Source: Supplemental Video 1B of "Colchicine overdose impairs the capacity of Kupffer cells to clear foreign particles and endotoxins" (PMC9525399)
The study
The authors use two-photon microscopy in intact livers of anaesthetised mice to ask whether colchicine, a drug that disrupts microtubules, affects Kupffer cells, the resident macrophages of the liver, which lie on the blood side of the lining of the sinusoids (liver blood capillaries).

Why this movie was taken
It is a control without colchicine, from a macrophage reporter mouse (LysM-Cre crossed with mT/mG). Cells with LysM-driven Cre express GFP (green; Kupffer cells); other cells carry tdTomato (red). Blue is probably Hoechst-stained DNA, which the paper uses for nuclei but does not state for this movie. The small yellow-orange spots are not explained. Single panel; the printed clock runs from 0.0 to 17.1 min over 64 frames, about 16 s apart if evenly spaced. Scale bar 50 µm.

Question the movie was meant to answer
What do Kupffer cells look like in the liver of an untreated living mouse, and what, if anything, changes in them over time?

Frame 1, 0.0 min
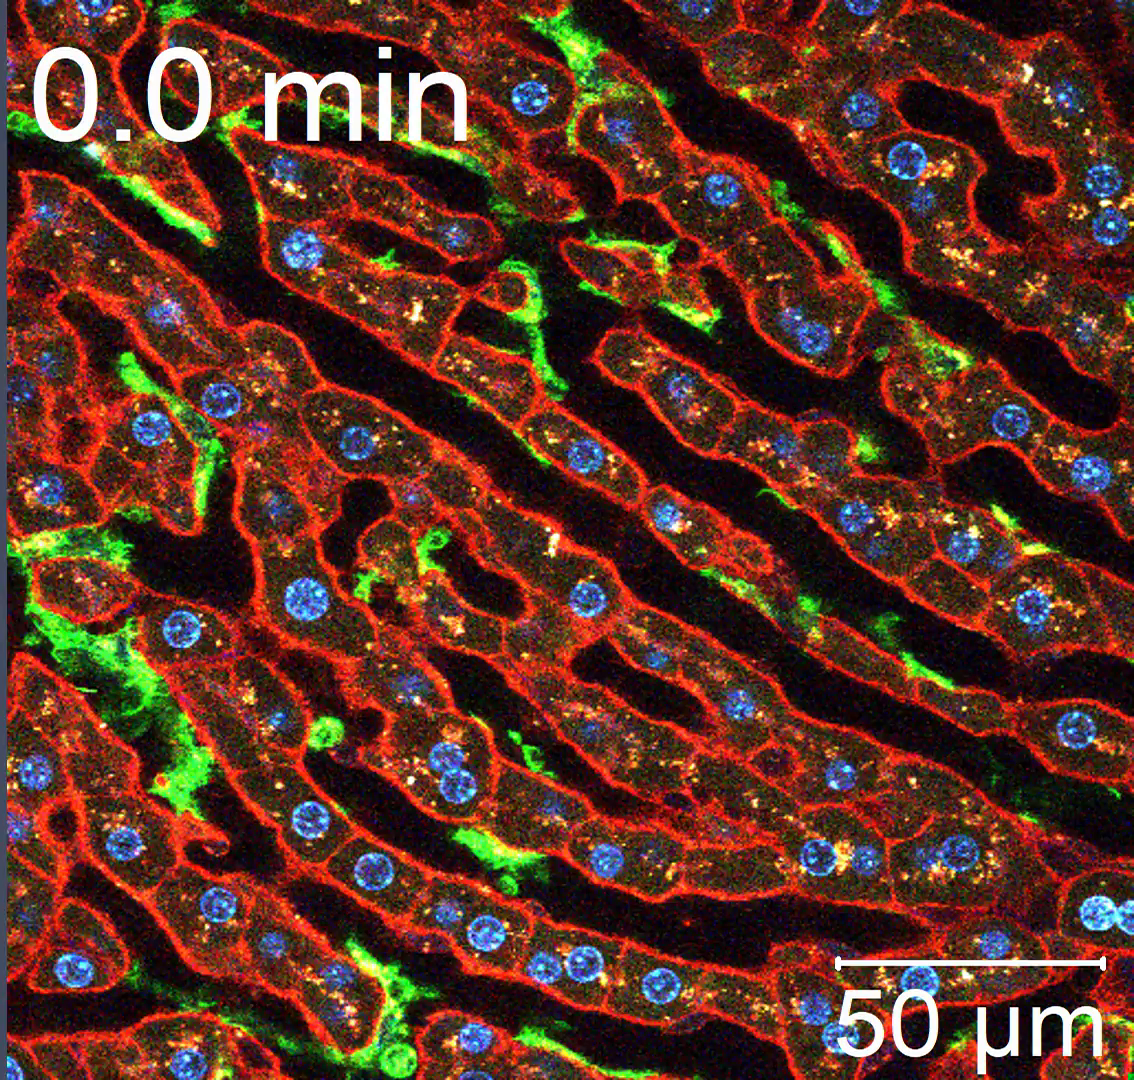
Hepatocytes form branching plates one or two cells thick, and blood runs in the sinusoids between them. Membrane-targeted tdTomato outlines the hepatocytes, many with round DNA-stained nuclei and some with two. The unlabelled sinusoid lumens are dark and look open, as expected in a perfused liver.

Kupffer cells, marked by membrane GFP after LysM-Cre recombination, sit where they can sample that blood. In other work they capture bacteria, debris and aged blood cells with membrane ruffles and extensions, which depend mainly on actin, while microtubules support cell shape and organelle and vesicle transport. This untreated animal shows how much Kupffer cells change shape without colchicine.

At the start they are spread and irregular rather than rounded. Some flatten along the sinusoid wall, others sit at junctions or reach into the lumen, and the large GFP-positive expanse in the close-up has a ragged, fringed border, possibly formed by more than one cell. Small GFP rings, about 6–7 µm across, could be Kupffer cell protrusions or vacuoles cut in section, or other LysM-lineage leukocytes such as neutrophils or monocytes. The bright spots inside hepatocytes are probably autofluorescent lysosomes or lipofuscin. One frame cannot show whether the ruffles are active.

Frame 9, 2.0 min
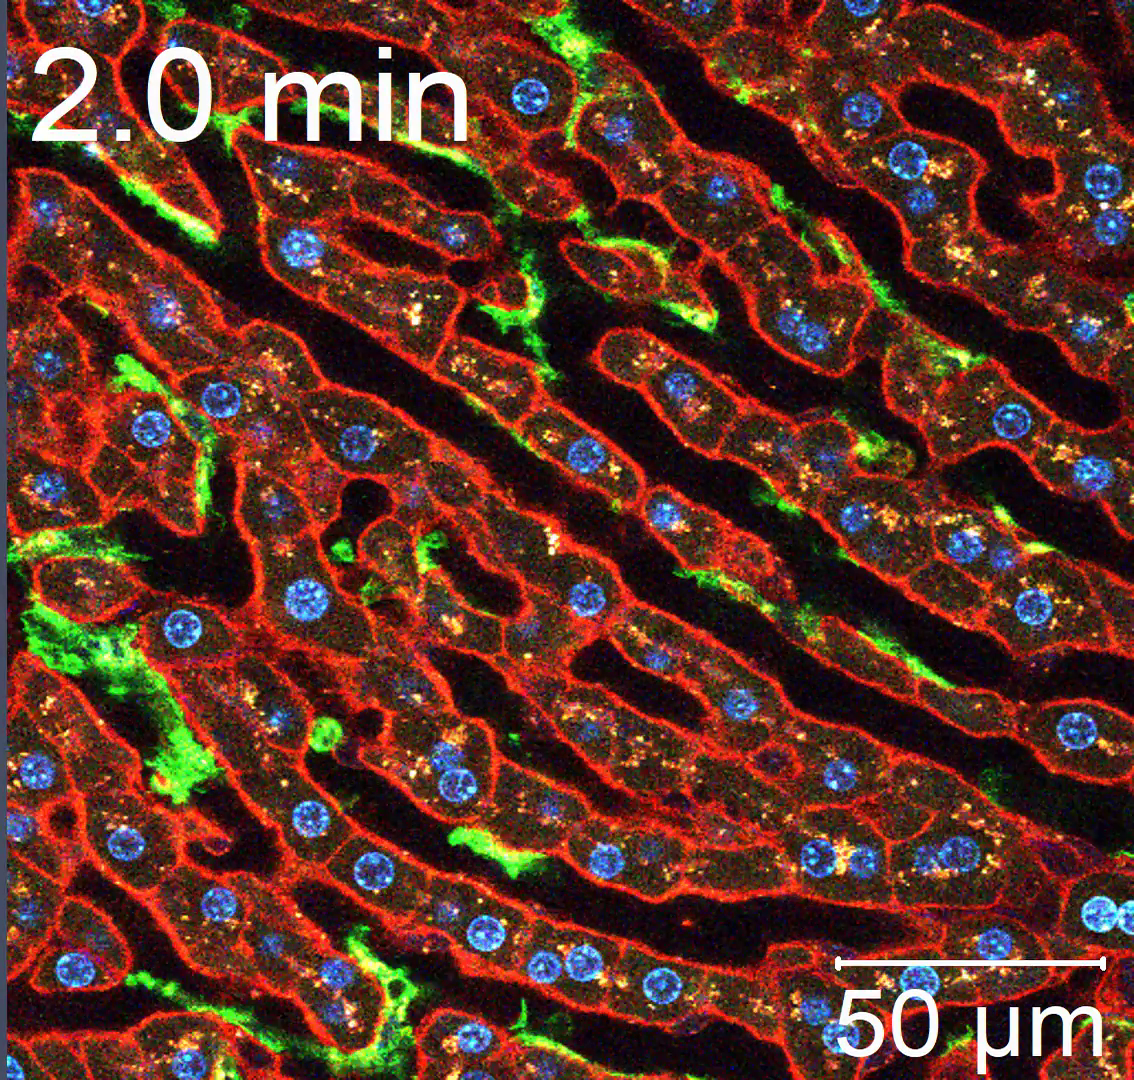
The Kupffer cells hold their posts but continually reshape their margins, which answers the earlier question: their ruffles are active in this untreated liver. The large GFP-positive expanse still occupies the same sinusoid while its fringe and the dark gaps within it change from frame to frame. The cell at the central junction has put out a side process into the lumen. Neighbouring hepatocyte nuclei barely move, so tissue drift cannot explain most of this, although slight focus shifts may hide thin processes.

Several GFP loops form and vanish within about a minute, including one at the tip of a cell near the lower edge. These are probably actin-driven ruffles or cups that sample blood, perhaps by macropinocytosis, though no cargo is visible. A compact body about 4 µm across appears in a sinusoid near 1.0 min, stays in place, then is gone by 2.0 min. It could be a protrusion tip or part of a briefly arrested leukocyte. The nearby ring persists, so the rings may not share one origin.

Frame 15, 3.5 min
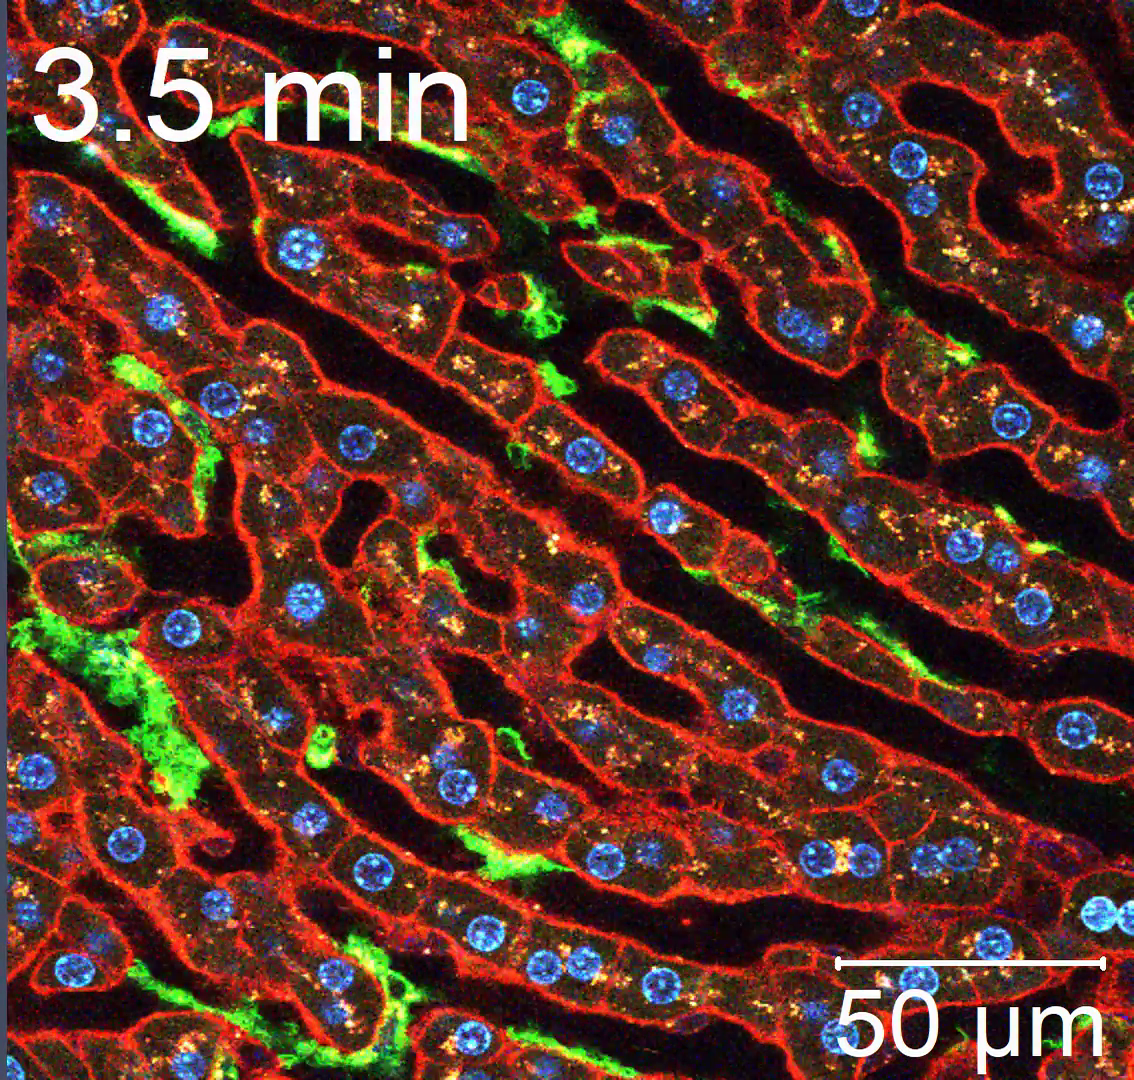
The Kupffer cells stay put but keep redistributing their membrane. In the large GFP-positive expanse, strands cross the dark central gap around 3.0 min. By 3.5 min a dense band runs the length of the sinusoid and the gap is reduced to a dark pocket along one wall, as if ruffles were spreading into the lumen. Near the upper central junction, the process reaching into the blood is separate from its cell body in this optical section from about 2.5 min; it has thinned or moved out of plane rather than necessarily broken. Farther down, a GFP speck lengthens into a curved hook, probably a protrusion probing the sinusoid.

At 3.0 min, striped GFP streaks fill two lumens and are gone in the next frame. They are probably LysM-lineage leukocytes carried past faster than the scan could draw them, indicating blood flow while the Kupffer cells hold on.

The GFP ring stays round until 3.3 min, then looks elongated at 3.5 min. New hepatocyte nuclei appear in that same frame, so a focus shift could explain this and part of the denser membrane.

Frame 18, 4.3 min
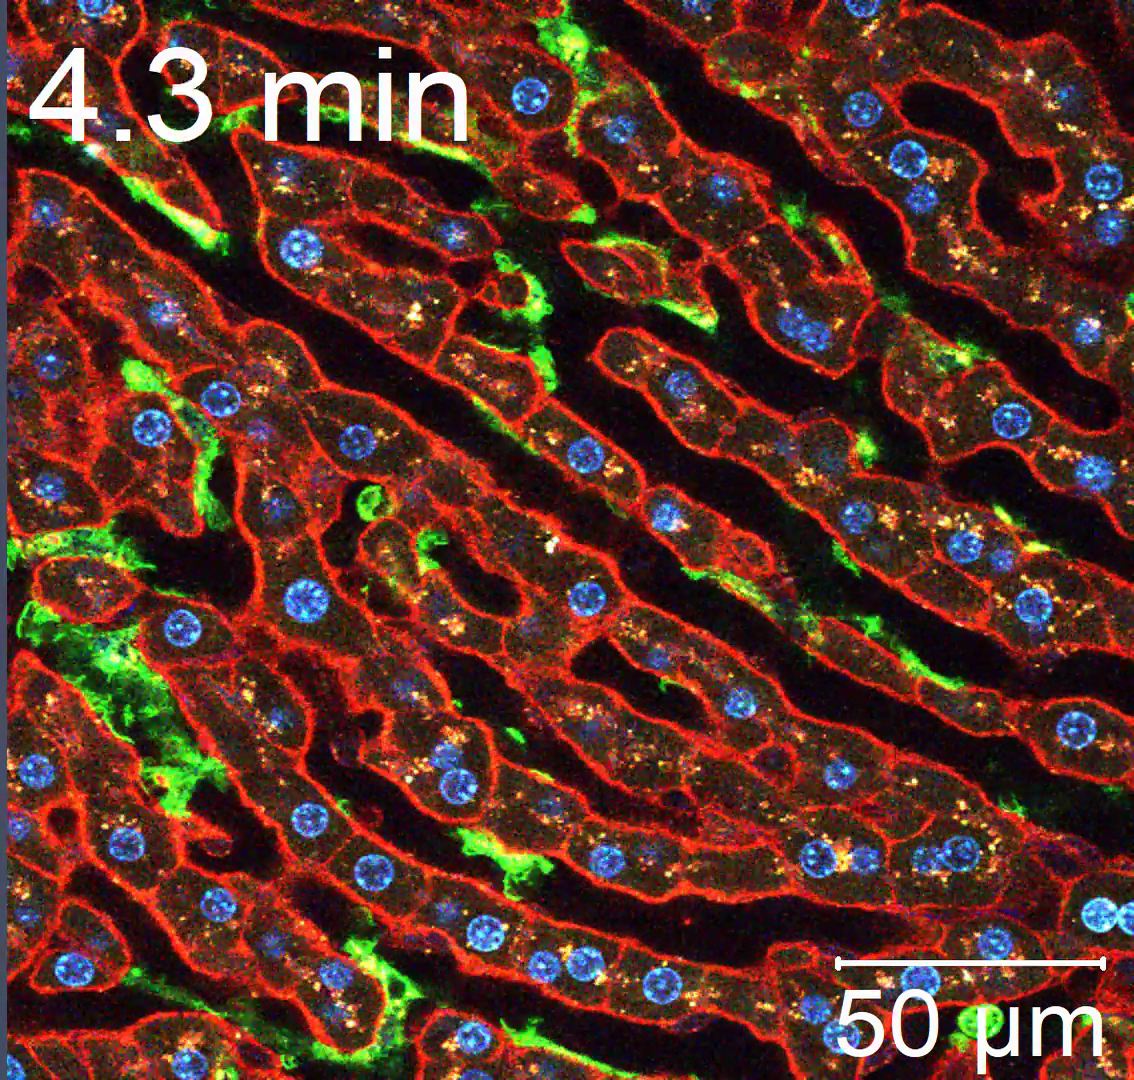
The GFP-positive population now looks like two kinds of cell: anchored Kupffer cells that remodel in place, and small rounded cells that come and go. The ring that had elongated at 3.5 min is gone from its sinusoid by 3.8 min, and a similar one about 6 µm across appears at 4.0 min in a sinusoid about 45 µm away, then stays. This favours LysM-lineage leukocytes, probably neutrophils or monocytes, pausing on the wall and moving on. No continuous path links the two, and a focus shift could still contribute.

The large Kupffer expanse loosens its dense band from 3.8 min. By 4.3 min the interior holds a dim mesh of membrane with bright strands across it and along both walls, and its lower end reaches across the lumen. The dense state was therefore brief, but the lumen did not empty. Its neighbour pushes a fringe into the sinusoid beside it, with a thin strand along the wall. At the upper central junction, cell body and process come close at 4.0 min but a gap remains at 4.3 min, so they are not seen to rejoin. The hook shrinks to a speck, as if withdrawn or out of plane.

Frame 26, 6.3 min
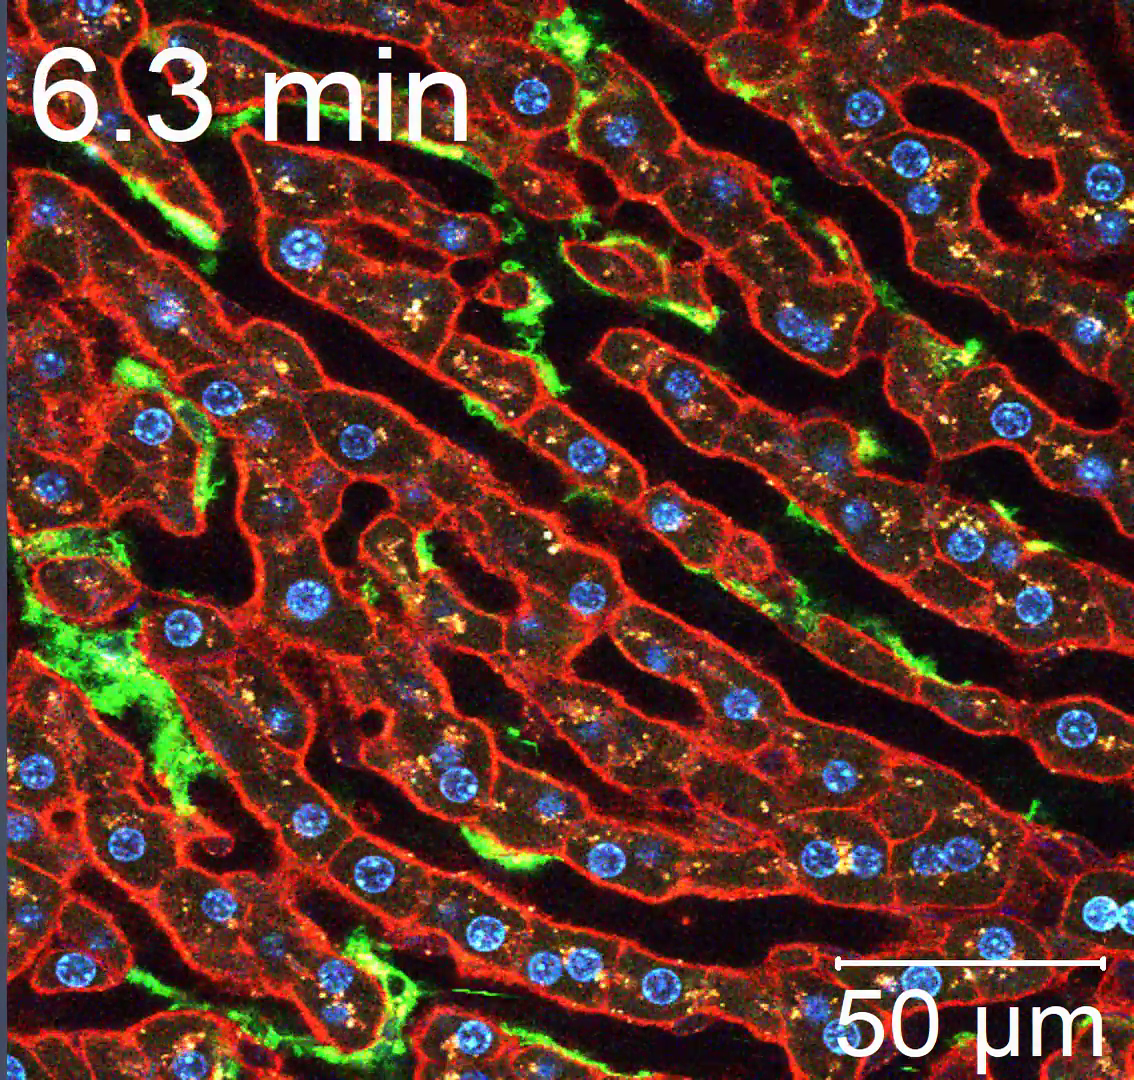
The large GFP-positive Kupffer expanse spreads over one stretch of its sinusoid and hugs the wall along the rest. A curled loop arches into the dark pocket at 5.3–5.8 min and is gone by 6.0 min, probably a ruffle folding back or being resorbed. At 6.3 min the broad part spans the lumen, while beyond it the membrane follows one wall beside a dark channel. Remodelling can therefore shift how much lumen the cell occupies without moving it from its post.

Across the hepatocyte plate below the upper central junction, a wall-hugging GFP strip curls up by 5.5 min into a ring 4–5 µm across that is closed from 5.8 min. In macrophages elsewhere, cup-shaped ruffles can seal into macropinosomes (PMC4179697), but a fold seen in section would look the same and no cargo is visible. The lower neighbour has drawn in its fringe to a smoother strip.

The leukocyte-like GFP ring stays until 5.5 min and is absent by 5.8 min, a pause of about 1.5 min. A dim round body about 5 µm across, outlined by tdTomato rather than GFP, is clear in another sinusoid from 5.8 min. It is probably a blood cell without LysM-Cre activity, such as a lymphocyte. Some hepatocyte nuclei change after 5.8 min, so a slight focus shift could contribute.

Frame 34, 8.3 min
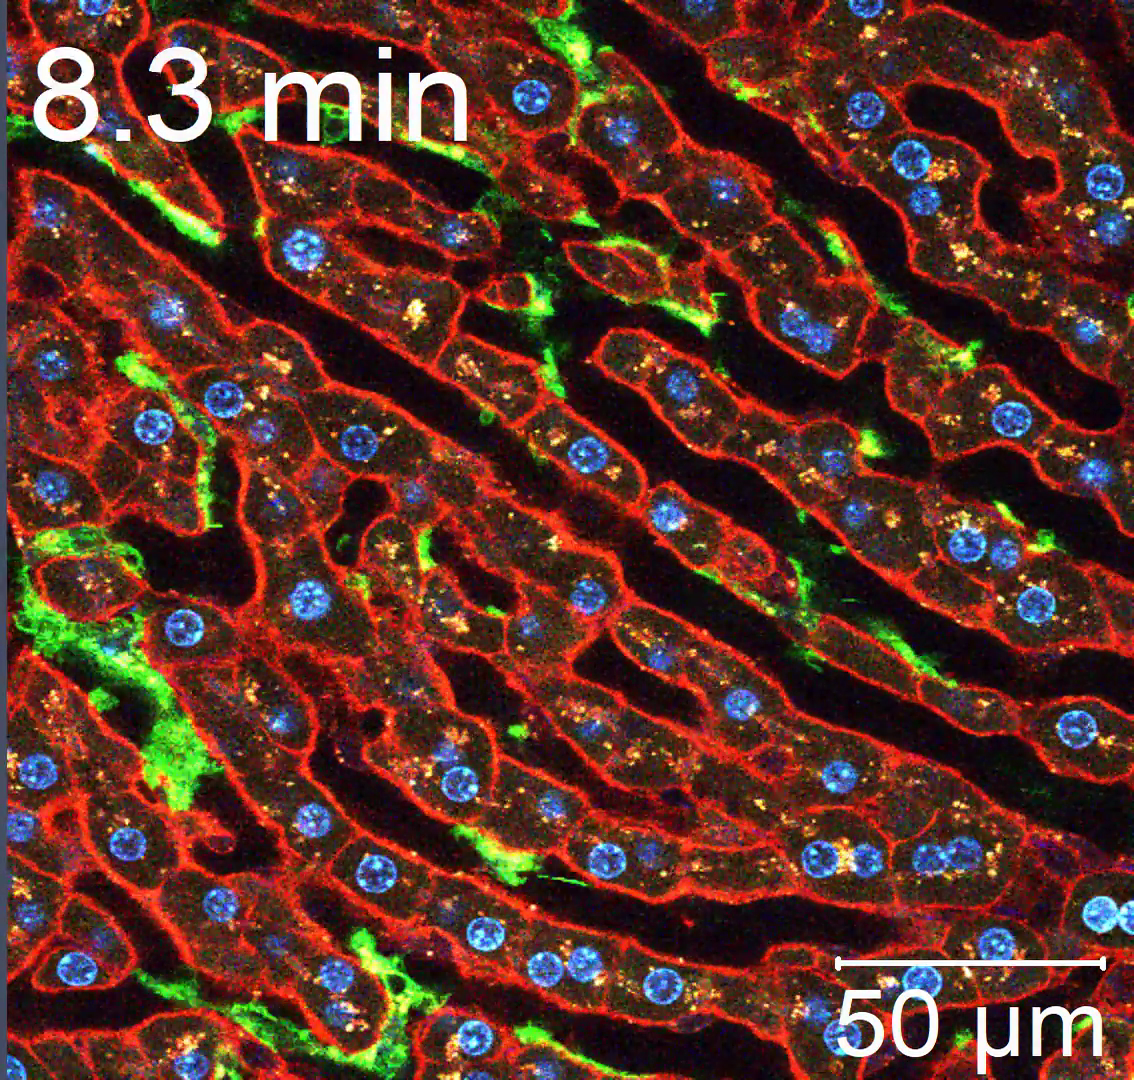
The large GFP-positive Kupffer expanse keeps moving membrane along its sinusoid without leaving it. It thins to a band on one wall by 7.0–7.3 min, widening the dark channel beside it. By 8.0 min an arm arches from the band into that channel. At 8.3 min the lower end is a dense block across most of the lumen, and a small GFP patch lies against the opposite wall, perhaps the arm's tip linked out of plane. Adjacent hepatocyte nuclei look much the same, so focus shift alone is unlikely to explain the redistribution. Local actin assembly with retraction elsewhere could, though actin is unlabelled.

The ring below the upper central junction shrinks to about 3 µm by 6.8 min and then holds its size and place to 8.3 min. It could be a macropinosome or a stubby protrusion seen end-on.

The lower neighbour's smooth strip was temporary: a rounded GFP mass lies against it for one frame at 6.8 min, perhaps a passing leukocyte, and a ragged fringe follows. In a sinusoid farther right, a wall-hugging cell raises a process into the lumen from about 7.0 min.

In another sinusoid a GFP ring seen at 6.5 min is gone by 7.0 min, whereas a nearby speck cycles through loop, hook and compact forms, so the rings probably have mixed origins. The tdTomato-outlined round body stays until about 7.5 min.

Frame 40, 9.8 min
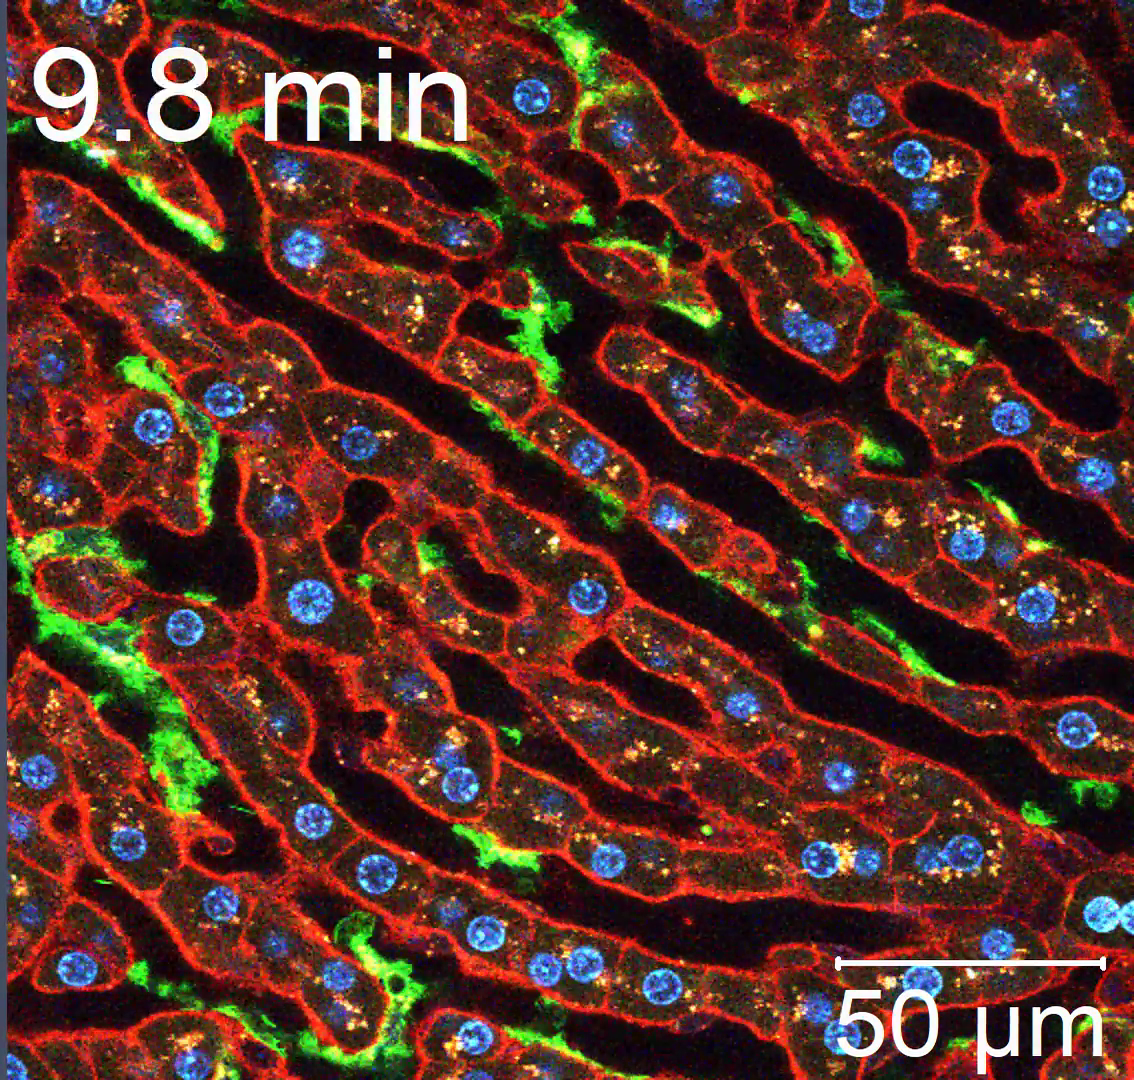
Kupffer cells keep building and dismantling membrane folds within seconds while blood-borne cells rush past them. A cell near the lower edge curls a rounded loop from its tip at 9.5–9.8 min, as it did earlier, and the lower neighbour of the large GFP-positive expanse is smooth at 9.0 min and ragged again by 9.3–9.8 min. Both fit cycles of actin-driven ruffling, though no uptake is visible. At 8.8 min that neighbour seemed to throw a broad loop across its sinusoid. The mass is streaked along the scan direction, nearly doubles the local GFP area and is gone in the next frame, so a leukocyte carried past is likelier.

At the upper central junction, two separate GFP profiles begin to join at 9.5 min and are continuous by 9.8 min. GFP-positive membrane also extends along the long central sinusoid, and patches appear near its far end. The large expanse looks thinner at 9.8 min, with a wider channel. Hepatocyte nuclei and outlines change in that last frame, so a focus shift probably accounts for much of the thinning, though the junction link began before it.

A round GFP-outlined cell appears in another sinusoid only at 8.5 min, most likely a briefly slowed leukocyte.

